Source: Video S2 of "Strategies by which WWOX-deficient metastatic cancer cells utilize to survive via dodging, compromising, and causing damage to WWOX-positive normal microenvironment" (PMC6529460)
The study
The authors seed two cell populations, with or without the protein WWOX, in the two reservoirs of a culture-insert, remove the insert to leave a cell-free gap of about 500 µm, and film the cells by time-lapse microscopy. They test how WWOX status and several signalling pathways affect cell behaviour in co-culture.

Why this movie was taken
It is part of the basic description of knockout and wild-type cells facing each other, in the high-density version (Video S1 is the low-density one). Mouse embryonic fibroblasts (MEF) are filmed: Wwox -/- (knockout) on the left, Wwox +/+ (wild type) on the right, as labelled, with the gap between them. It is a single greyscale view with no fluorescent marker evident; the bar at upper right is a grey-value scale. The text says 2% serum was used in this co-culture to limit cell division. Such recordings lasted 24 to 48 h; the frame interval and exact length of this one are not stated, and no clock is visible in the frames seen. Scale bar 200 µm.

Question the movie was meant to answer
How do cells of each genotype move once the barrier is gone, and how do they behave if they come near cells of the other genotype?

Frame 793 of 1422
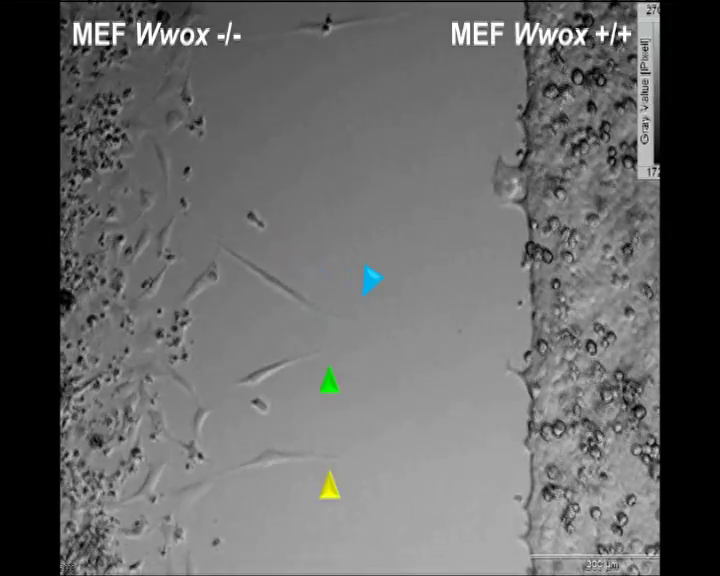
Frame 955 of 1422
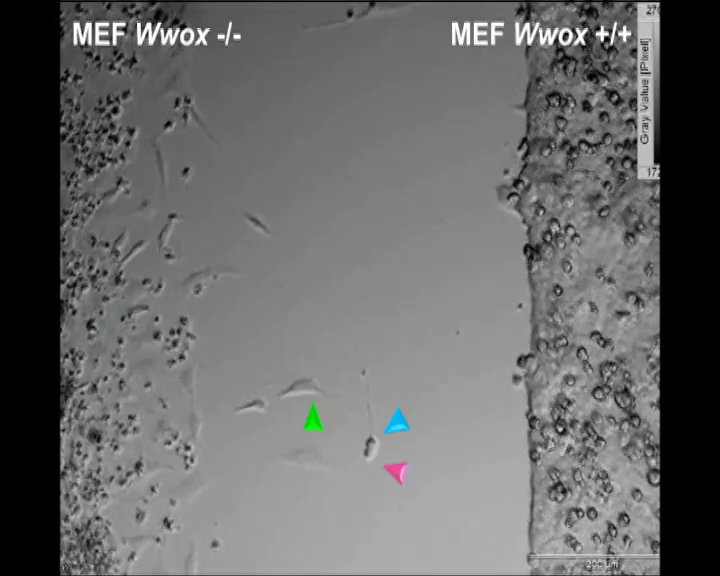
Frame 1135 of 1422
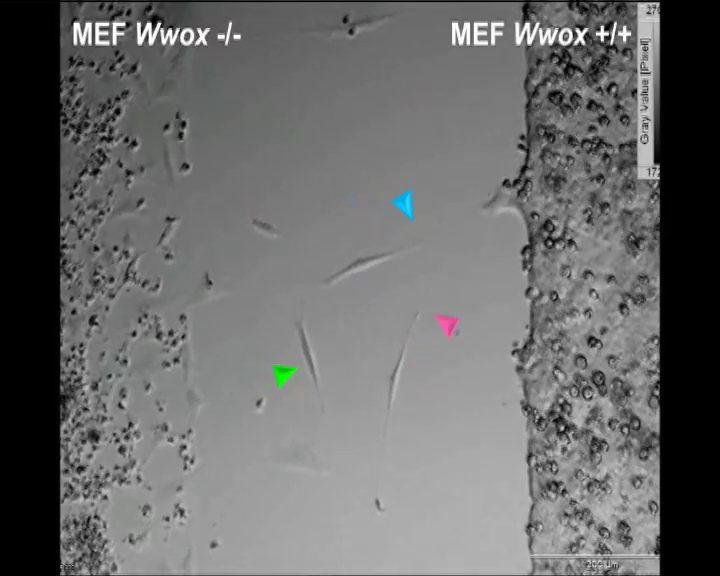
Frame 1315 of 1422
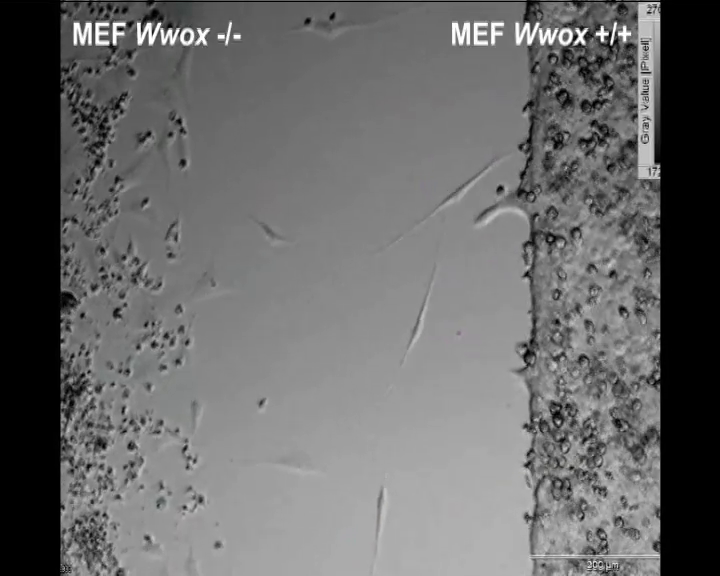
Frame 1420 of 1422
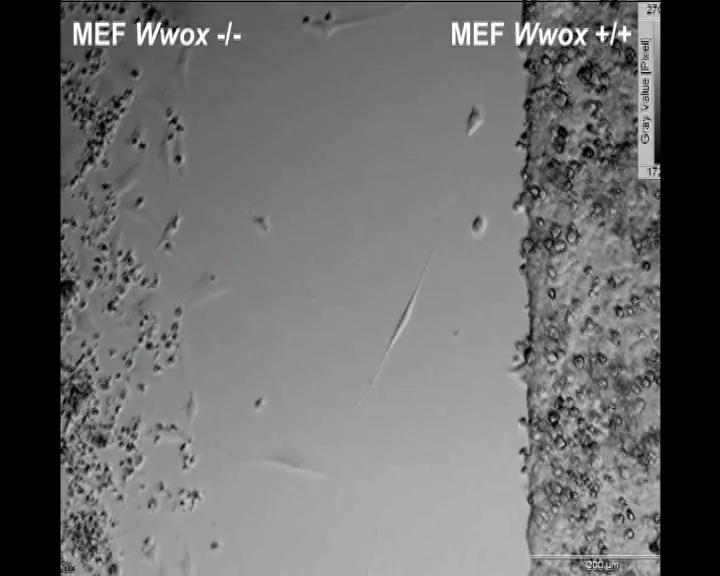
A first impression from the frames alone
Several knockout fibroblasts use almost the same lane, parallel to the wild-type front. Seen: the mother cell swings onto a line parallel to the wild-type edge (933) and divides there. One daughter travels down that line and back (1014-1095). The middle leader pulled away while the daughters were near, but later curves onto nearly the same line and follows it out of view (1257-1379). Inference: retraction fibres or matrix left by the first cells may guide later ones. Alternatively, a fixed distance from the wild type may mark the boundary of a repellent, or the substrate may carry a groove. The earlier notes treat the turn and the later passage as separate events and do not consider reuse of a trail.

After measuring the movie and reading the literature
Fibroblast turns onto a departed cell's path
In one movie, one knockout fibroblast came to lie on the path a neighbouring cell had just left, but only after its tip reached that neighbour's withdrawing tail and overshot the path, so an ordinary cell-to-cell encounter or coincidence explains the shared lane as well as a trail on the dish would.

What is missing comes first. No trail was labelled, the event was seen once, and the chance test went against a special lane: about one heading in seven would overlap as well.

Three knockout fibroblasts ran ahead into the gap, and the first reader saw several use one lane. The lane exists, but it holds one family and one other cell. Over about 115 µm of the lower gap the returning daughter (pink) and the later cell (green) have axes 3-9 µm apart, some 235 µm from the wild-type edge; higher up they part.

The family part is ordinary in outline. The mother swung onto the line, rounded and divided there, and her two daughters left in opposite directions along her axis. One of two (blue) retraced her incoming path to within about 6 px over its upper part, though 11-18 px off nearer the division site. Retraction fibres do guide respreading daughters elsewhere; here that is inferred. The other daughter (pink) went down and back with its tail anchored below, then slanted away from the mother's route. Its downward leg was seen but not measured. The slope, and blue's arrival at the wild-type edge, argue against a fixed stand-off. No groove is visible beforehand.

Green is the only user from outside the family. Over frames 1141-1183 it swung towards pink's stretched tail. Its tip met the rounded tail end at frames 1198-1204, and the tail, already sliding, recoiled about 100 µm by frame 1210. Green's front then crossed the lane, overshot by about 30 µm, bent downwards on the far side, and came to lie on the lane only as the bowed cell straightened. A cell reading a trail might be expected to turn at it; this one turned beyond it, just after touching another cell. I favour the encounter (about 45%) over trail guidance (25%) and coincidence (20%), but the movie cannot decide cause.

None of the three other movies opened showed such a lane on sampled frames, and daughter paths were not tracked there. Their excess of revisits is confounded by cells hovering in place.

Fig. 3b shows the division on this line. The passages read do not mention lane reuse or tail contact, and Fig. 3a re-centres the tracks. The nearest result opened is that fibroblasts leave tracks which cancer cells follow; what is left is a single unlabelled tip-to-tail event. The next step is to label membrane and fibronectin and compare cells crossing empty paths with cells touching living tails.

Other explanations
Trail guidance of green by fibres or matrix: for, final offset 2-6 px and a known mechanism; against, it crossed the lane and turned outside it, overlap is within chance, and pink left the mother's path. Brightfield cannot show a trail. About 25%. 
Coincidence of an independent turn: 12-16% of headings overlap as well. About 20%. 
Fixed stand-off from a wild-type repellent: for, about 235 µm over the lower lane; against, the lane slopes and blue goes to the edge. About 7%. 
Substrate groove: none seen before arrival, though compression could hide a faint one. About 3%.

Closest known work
Nearest: PMC10431708 (passages opened): fibroblasts leave membranous tracks that cancer cells follow. Same: a later cell on a fibroblast's path. Differs: labelled tracks, cancer followers. Left as new here: one unlabelled event in which a fibroblast's tip reaches another's tail before lying on its path. 
PMC7614879 (opened): daughters respread along retraction fibres to the mother's footprint. Differs: footprint, not a path. 
PMC8257581 (opened): MDCK cells go back over their own deposited footprint. Differs: patterned lines, single cells. 
PMC7190671 (opened): HT1080 cells follow exosome trails. 
PMC4761371 (opened): contact inhibition review; head-to-side collisions differ from head-to-head. No tip-to-tail case in the passages read. 
PMC8211909 (opened): same group's follow-up; no trail mentioned in the passages read.

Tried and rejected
Substrate groove: no line in early medians. Fixed stand-off: lane slopes, blue reaches the edge. Revisit statistic as proof of trails: confounded by hovering cells. Orientation of elongated cells in S1 and S5: too few in mid-gap. Pink's upper overlap with the mother (0.31): mask includes the blue daughter. Downward leg of pink: axis trace empty. Tail trace after frame 1222 in a check follows the green cell and was discarded; green tips in a check lag the faint tip seen in a check. Frame-repeat parity gave no interval.

